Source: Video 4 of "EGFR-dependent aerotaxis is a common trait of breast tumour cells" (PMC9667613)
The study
The authors place a spot of cells under a glass coverslip, so that the cells' own respiration is expected to set up an oxygen gradient, and film how cells from breast tumours and breast cell lines move.

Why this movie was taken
It tests the assay inside extracellular matrix. About 4,000 MCF10A cells (immortalised, non-transformed human breast epithelial line) were spotted in a 96-well plate, left to adhere, covered with Cultrex basement membrane extract (a Matrigel-like gel) and confined under a 6 mm coverslip. Single panel, transmitted-light Incucyte time-lapse, no fluorescent marker. Printed clock 0 to 60 h; 28 frames, interval not stated. Scale bar 0.5 mm.

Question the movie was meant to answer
How do the cells of a confined MCF10A cluster behave over 60 h when embedded in matrix?

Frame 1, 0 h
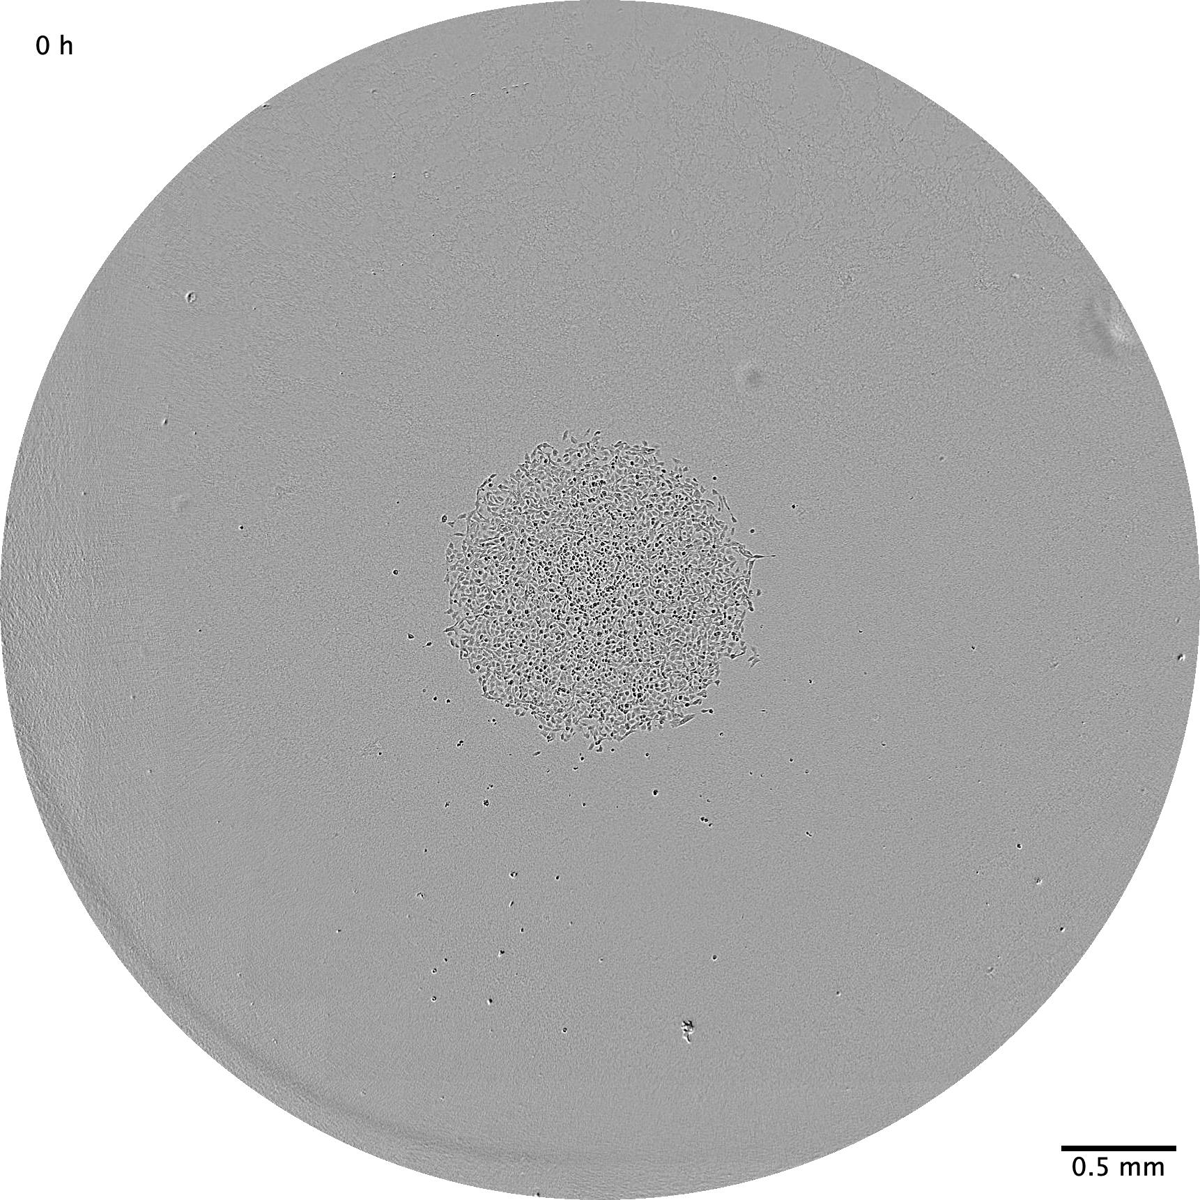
MCF10A cells are non-transformed breast epithelial cells that still depend on integrin adhesion, E-cadherin junctions and, usually, EGF. On plastic they crawl and merge into sheets; in basement membrane gel, work elsewhere shows that they grow into compact spherical acini that stop enlarging only after more than a week (PMC2666639). Here about 4,000 of them have adhered as a spot, been overlaid with such a gel and been sealed under a coverslip. Oxygen can then enter mainly from the coverslip's rim, so mitochondrial respiration should deplete it most in the crowded middle and leave a gradient rising outward; that gradient is expected, not visible here. The movie asks whether cells leave along it when matrix surrounds them, or stay together.

At 0 h the cells form one roughly circular colony just under 1.4 mm across, with almost 2 mm of nearly empty territory around it. Most are spread and angular, so they have anchored to the substrate. Many compact, rounded cells lie among them, especially centrally; they could be incompletely spread, piled up, dividing or dying. At the margin a few cells are elongated, one cluster with a thin outward process, and a few spindle-shaped cells already lie just outside the upper edge; a single frame cannot show migration. The scattered round bodies farther out are probably stray cells or debris from spotting, not emigrants.

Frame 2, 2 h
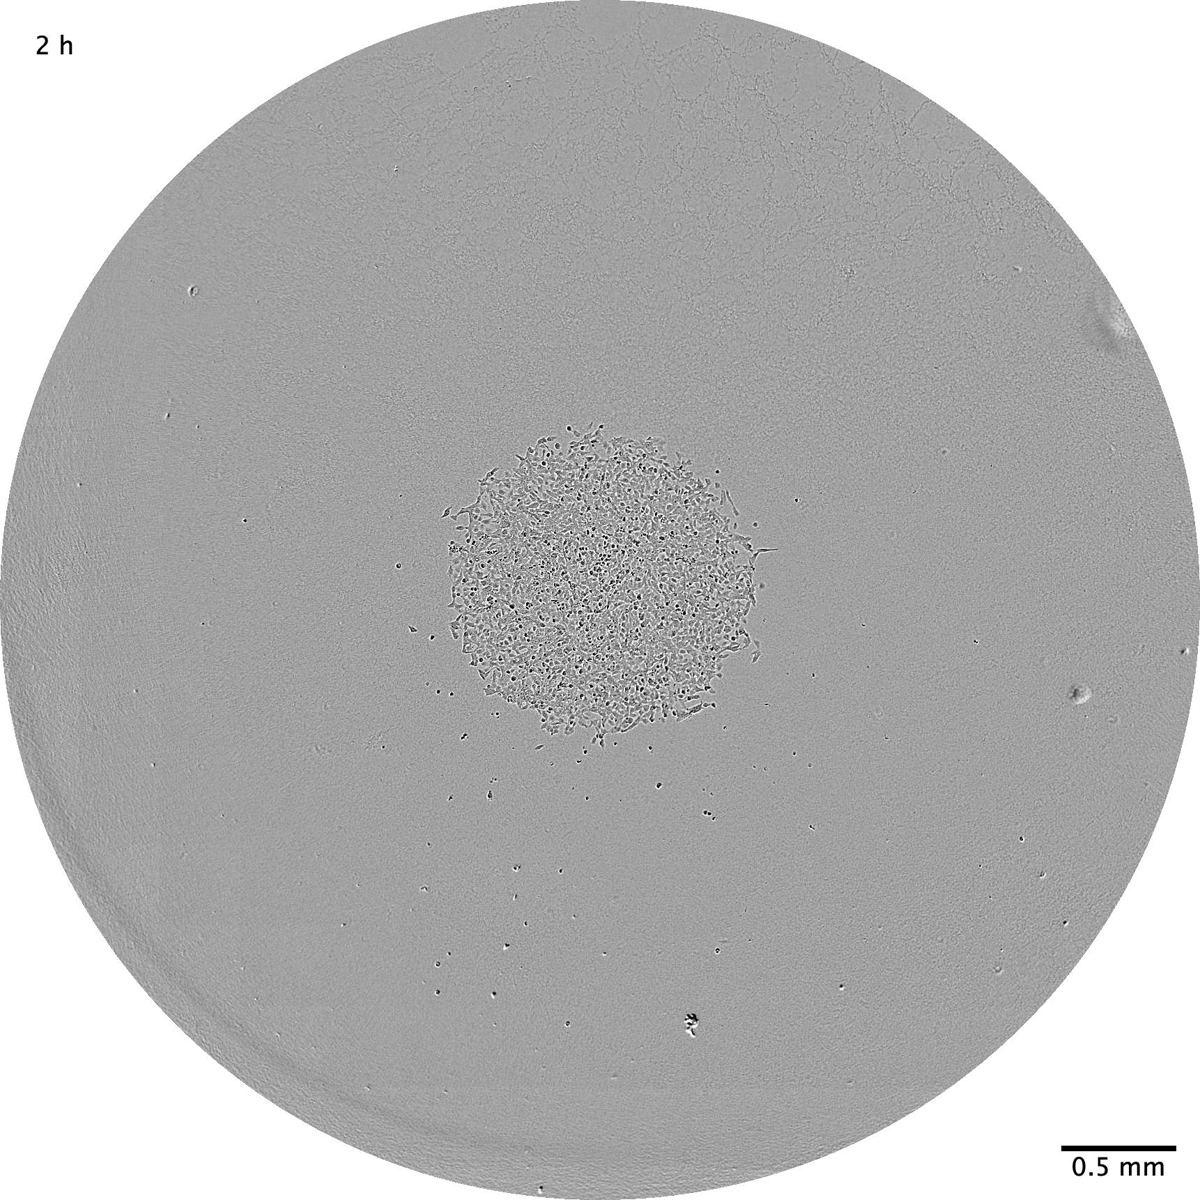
The cells are now settling more firmly onto their substrate, but the colony is not dispersing. Many of the compact, rounded cells that crowded the centre at 0 h are gone from view, about four in ten of them, and the interior looks flatter and more evenly spread. Most likely, integrin contacts are maturing and actin-driven lamellipodia are flattening late-spreading cells, perhaps after the disturbance of adding gel and coverslip. Some rounded cells could instead have been pressed down or lost, and a small focus change could exaggerate the difference.

At the margin, cells have become more angular and tapered, with short points reaching into the empty matrix. They are probing a free edge, yet the colony is still just under 1.4 mm across, so there is no net outward advance. In liquid medium, a similar coverslip produces a graded hypoxia response at the edge of an MCF10A cluster within 1 h, and cells start to detach from about 4 h (PMC6208388). So a gradient could already exist here, but two hours is early for cells to have answered it.

The stray bodies keep their relative positions, but one beside the colony has changed from compact to angular, so at least some are probably living, attached cells rather than debris.

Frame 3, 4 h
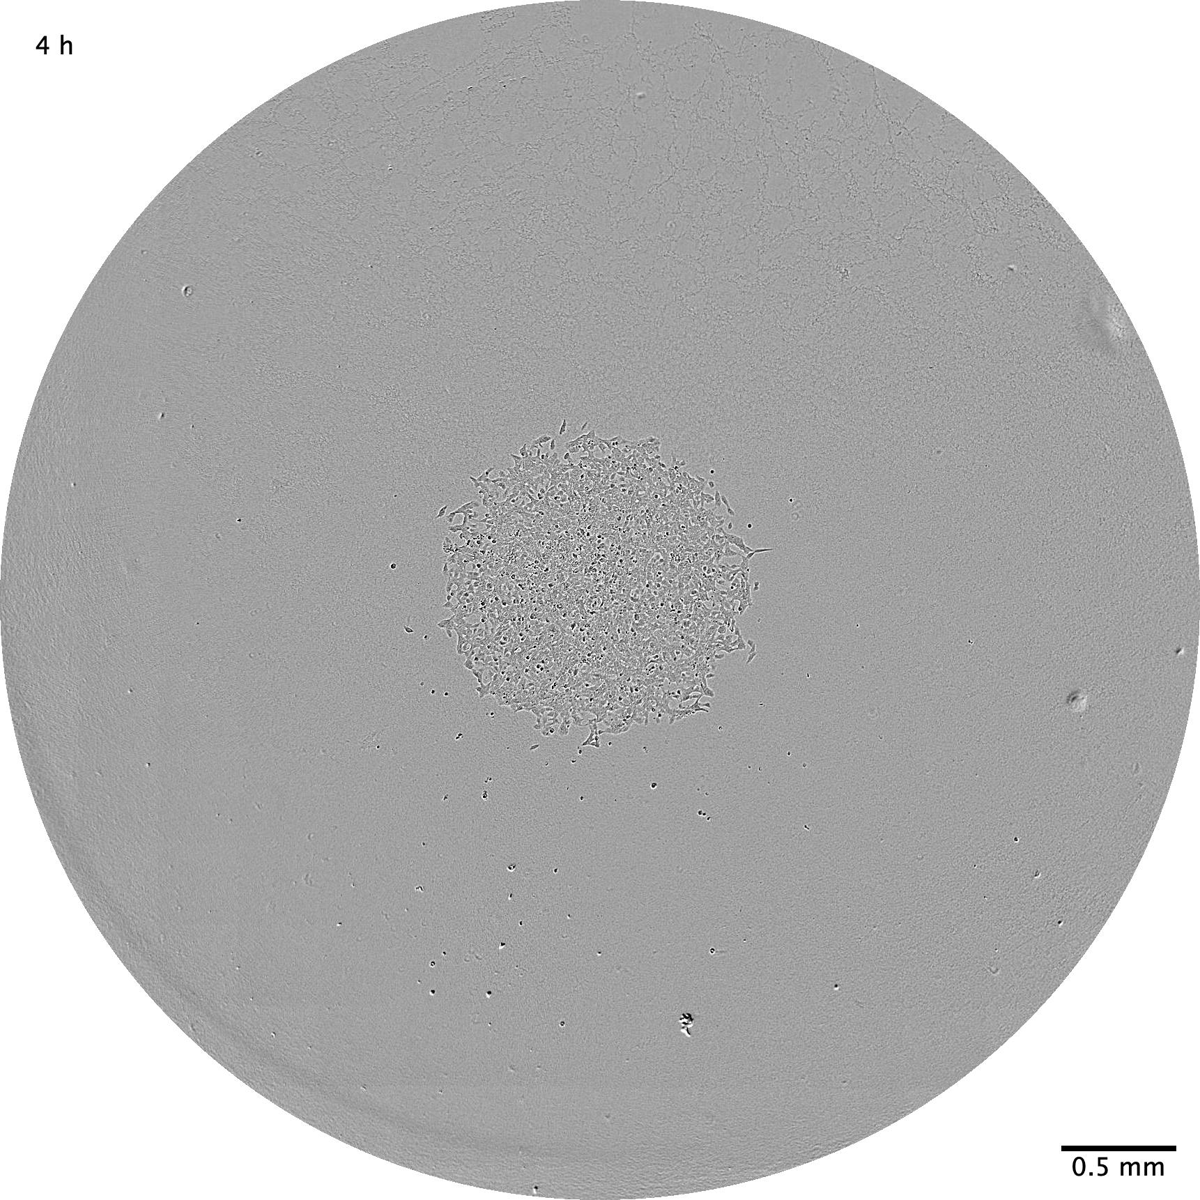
The MCF10A cells are flattening further and linking up with their neighbours. Outlines that were separate at 2 h now blur into a more continuous sheet in the interior, and little more than half as many dark, rounded cells remain. E-cadherin contacts probably form as spreading cells meet, though neither junctions nor cadherin can be seen here, and tightly apposed cells would look similar.

The outer few rows behave differently. Their cells join into strands and small pointed groups with cell-free gaps between them, so the rim is loosening while the middle consolidates. Local traction could open such gaps, as cells pull on neighbours while gripping the substrate. The few spindle-shaped cells just outside the upper edge were already there at 0 h; they have changed shape but not left, so they are no sign of new emigration.

The colony keeps its width of just under 1.4 mm, and the stray bodies keep their spacing once a slight shift of the whole field is discounted. This is rearrangement at a free edge, without outward migration, although confined MCF10A cells in liquid medium begin to detach at about this time (PMC6208388).

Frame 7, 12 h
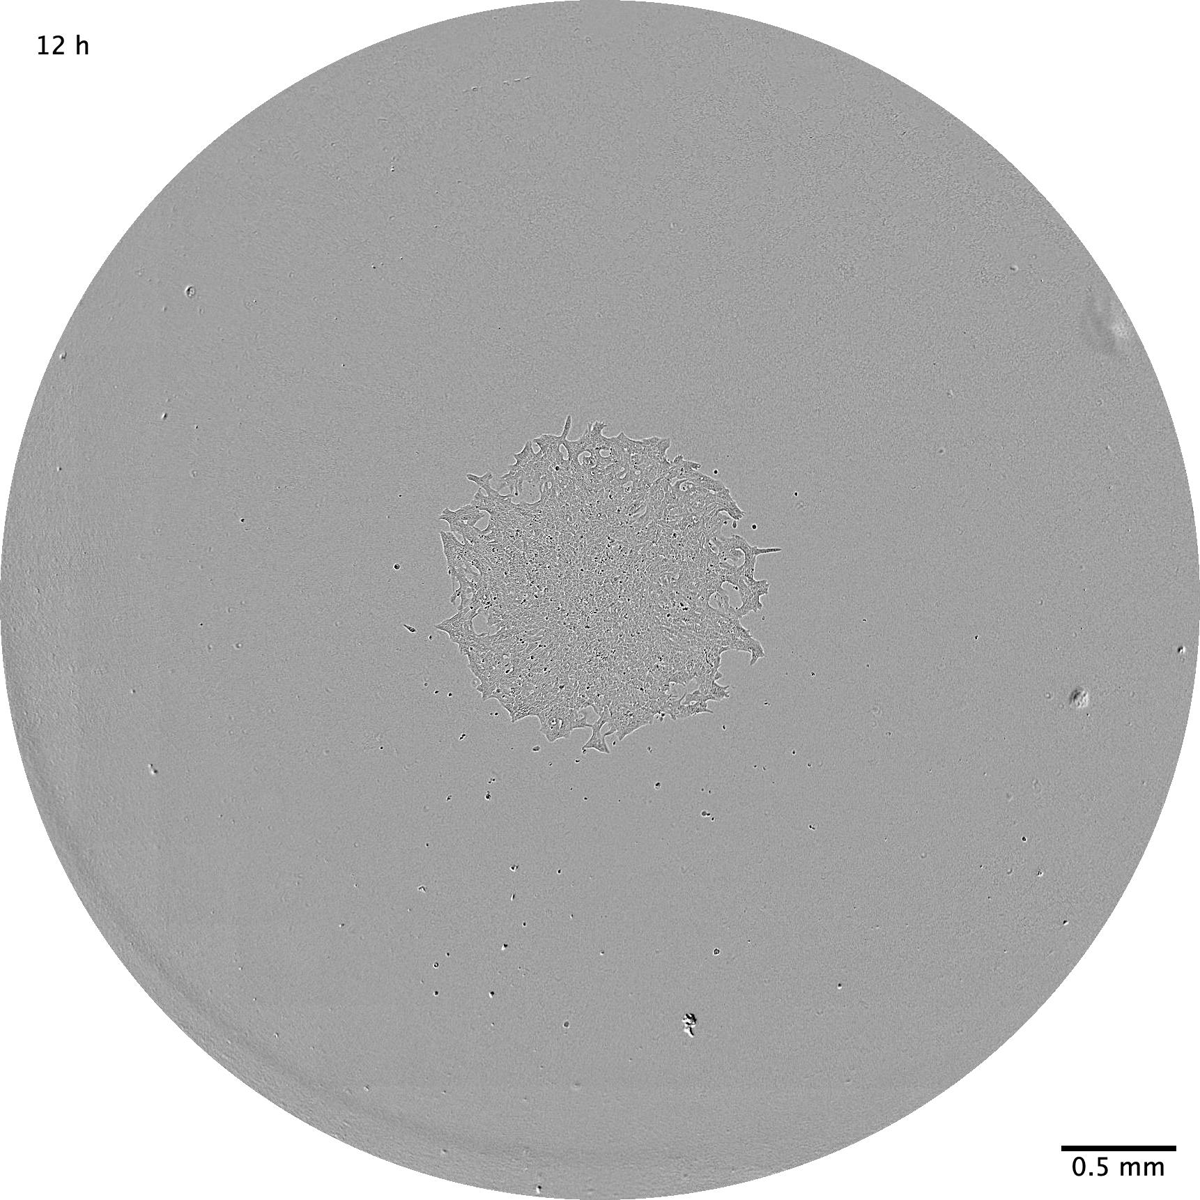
The MCF10A cells have joined into one cohesive sheet whose margin looks to be under tension, but the sheet as a whole has not yet advanced. Through 6 to 8 h, separate marginal cells and strands fused and most rounded bodies in the interior faded from view. By 10 to 12 h, the rim has smooth concave arcs strung between pointed multicellular tips, with rounded cell-free windows behind them. That shape suggests contractile actomyosin along free edges, pinned where tip cells grip the substrate, though actin is not labelled.

Between the centre and the rim, cells are just beginning to lie along radial lines. The alignment is still weak, and there is none in the outermost zone, so pull from the edge may be starting to reach inward through cell–cell junctions; crowding could contribute.

The colony remains just under 1.4 mm across, with at most a few micrometres gained all round. Several of the spindle cells that lay outside the rim are now joined to the sheet, and one at the top forms a slender finger, so cohesion is winning. A free edge alone could explain this early polarity; oxygen guidance remains untested.

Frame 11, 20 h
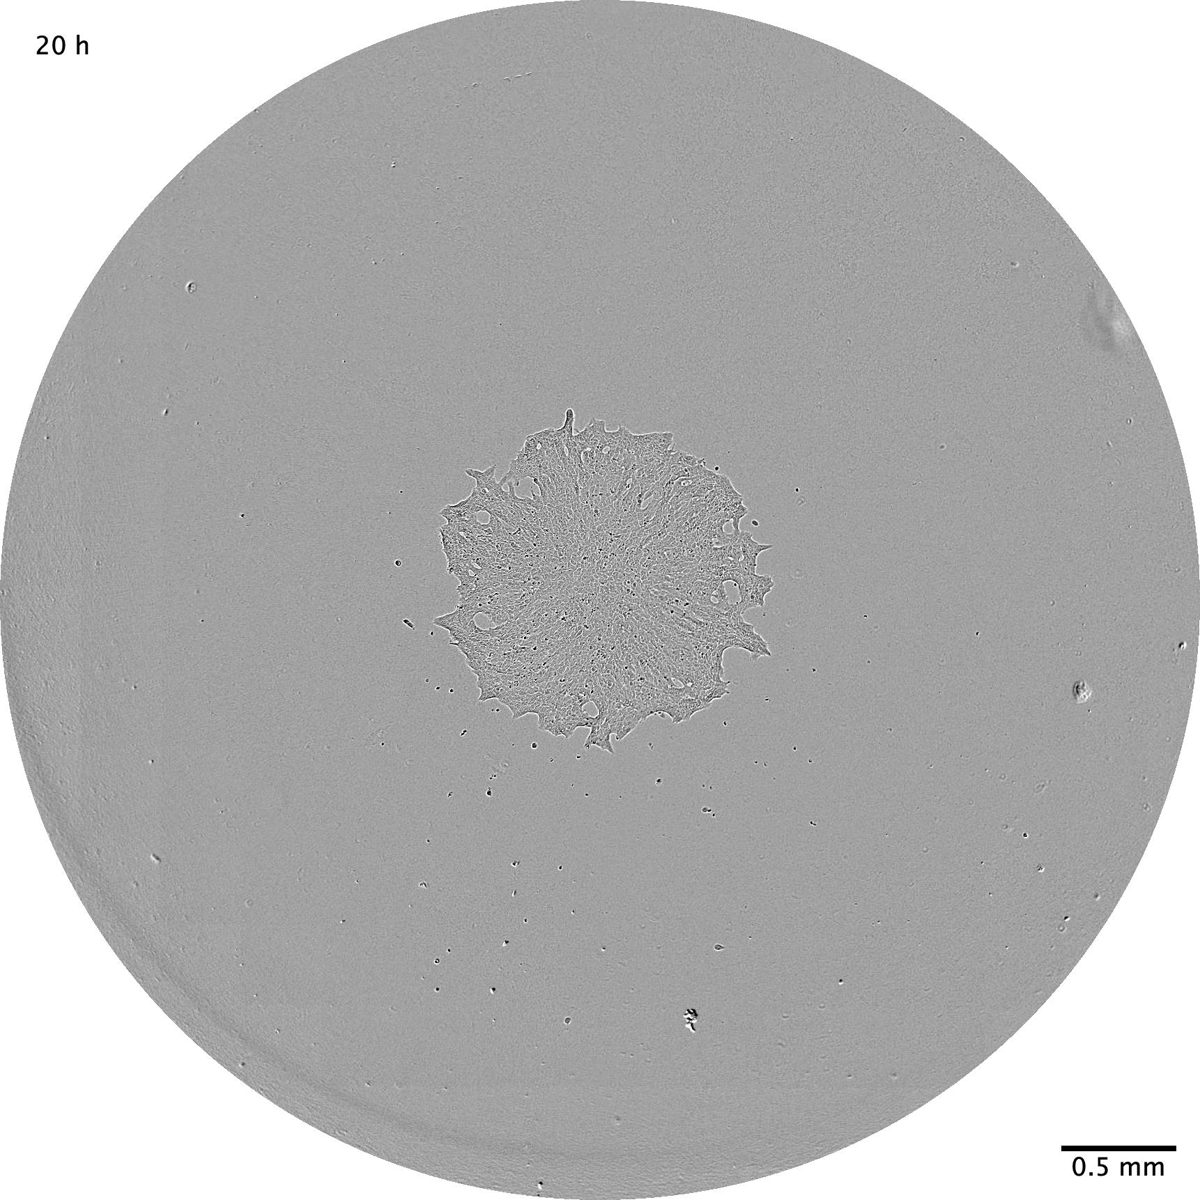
The MCF10A sheet is building strong radial order while its boundary starts to fill out very slowly. By 20 h elongated cells run like spokes from near the margin deep into the colony, while cells in the middle keep short, polygonal outlines. The spokes sharpened gradually from about 14 h, as expected if marginal cells pull outward and junctions pass that tension inward.

The advance is slight: since 12 h the sheet has gained about 4% in area, equal to 10 to 15 µm all round, and it now measures about 1.4 mm across. Most of this comes from stretches between tips, because the tips themselves mostly hold their positions and one slender process shortened early. Probably their traction is nearly balanced by the contractile, cohesive sheet behind them; resistance from the gel could add to this.

Several small windows near the rim have closed, and larger ones have become rounder, consistent with cells spreading into them and actomyosin tension around their edges. The few dozen dark, compact bodies left in the interior have not become fewer since 12 h, so the early phase of flattening is over. No cells visibly leave. Radial polarity would fit either free-edge traction or an oxygen gradient, so it cannot separate them.

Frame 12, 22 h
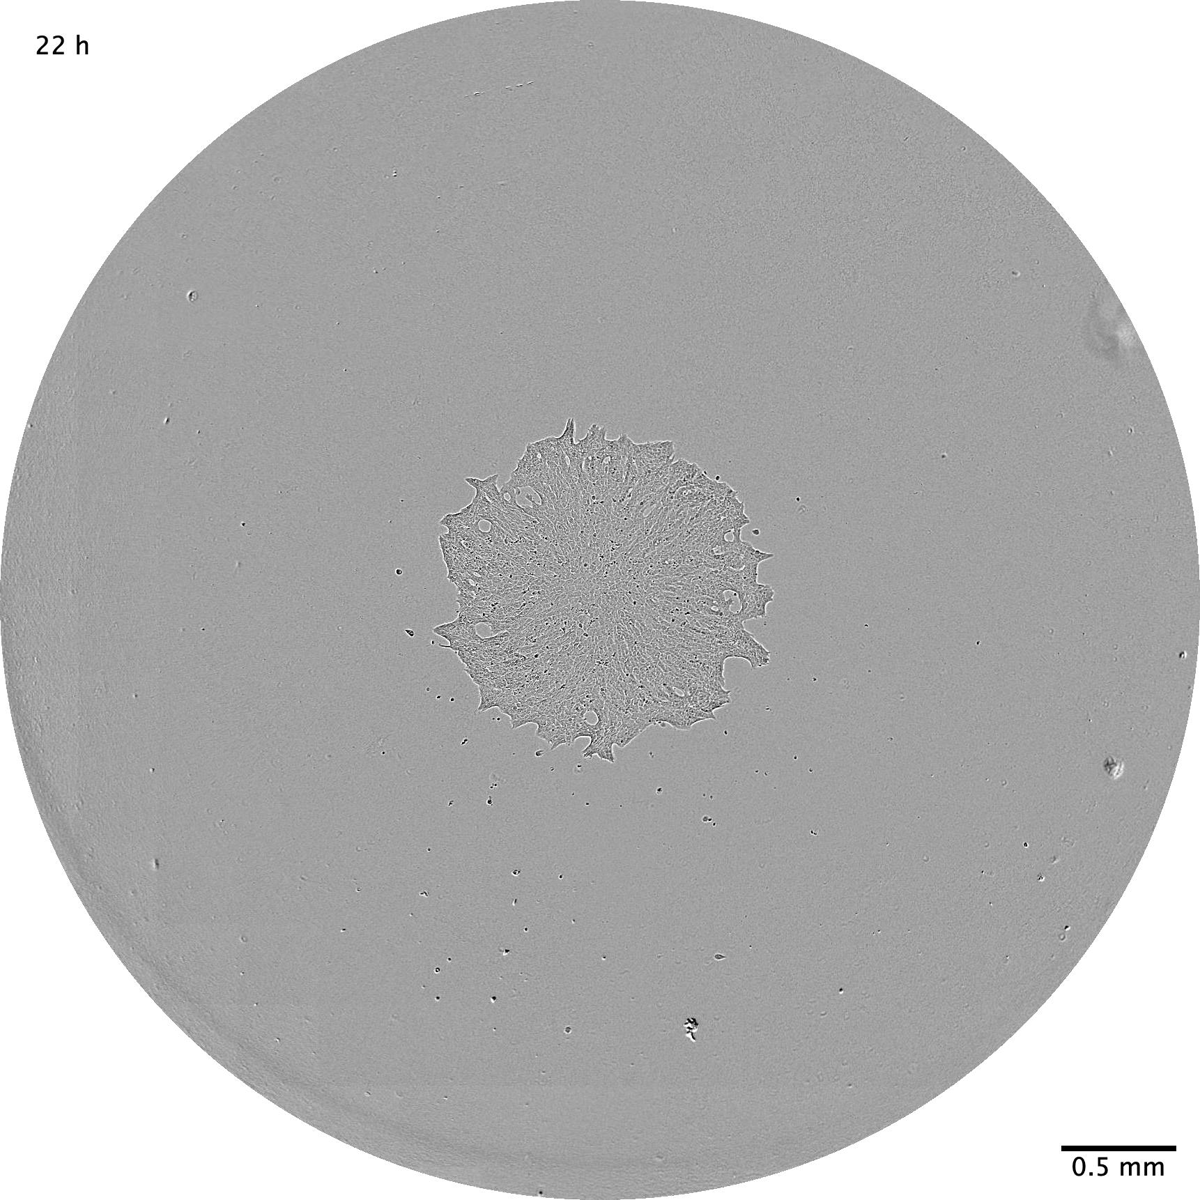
The MCF10A sheet is creeping outward as one body while its marginal cells remodel locally. After the slight shift of the whole field is discounted, it measures about 1.4 mm across and has gained roughly 17 µm all round since 12 h, a pace of 1 to 2 µm per hour. The pointed tips and radial spokes are nearly the same, so the rim moves as a unit, with no cells breaking away.

Cells extend into two of the larger windows, one on the right and one at the upper left, so these are beginning to fill or divide; probably lamellipodia are crawling across them. Beside the lower tip, by contrast, the free edge has drawn into a rounder, deeper arc, consistent with contraction between anchored cells. A thin process near the left tip has lengthened, and the lower-right tip has become blunter.

The isolated cell just beyond the left margin has changed from rod-like to teardrop-shaped in place, so it is probably alive but not migrating away. The slow collective advance needs no oxygen cue: spreading at a free edge or growth would also produce it.

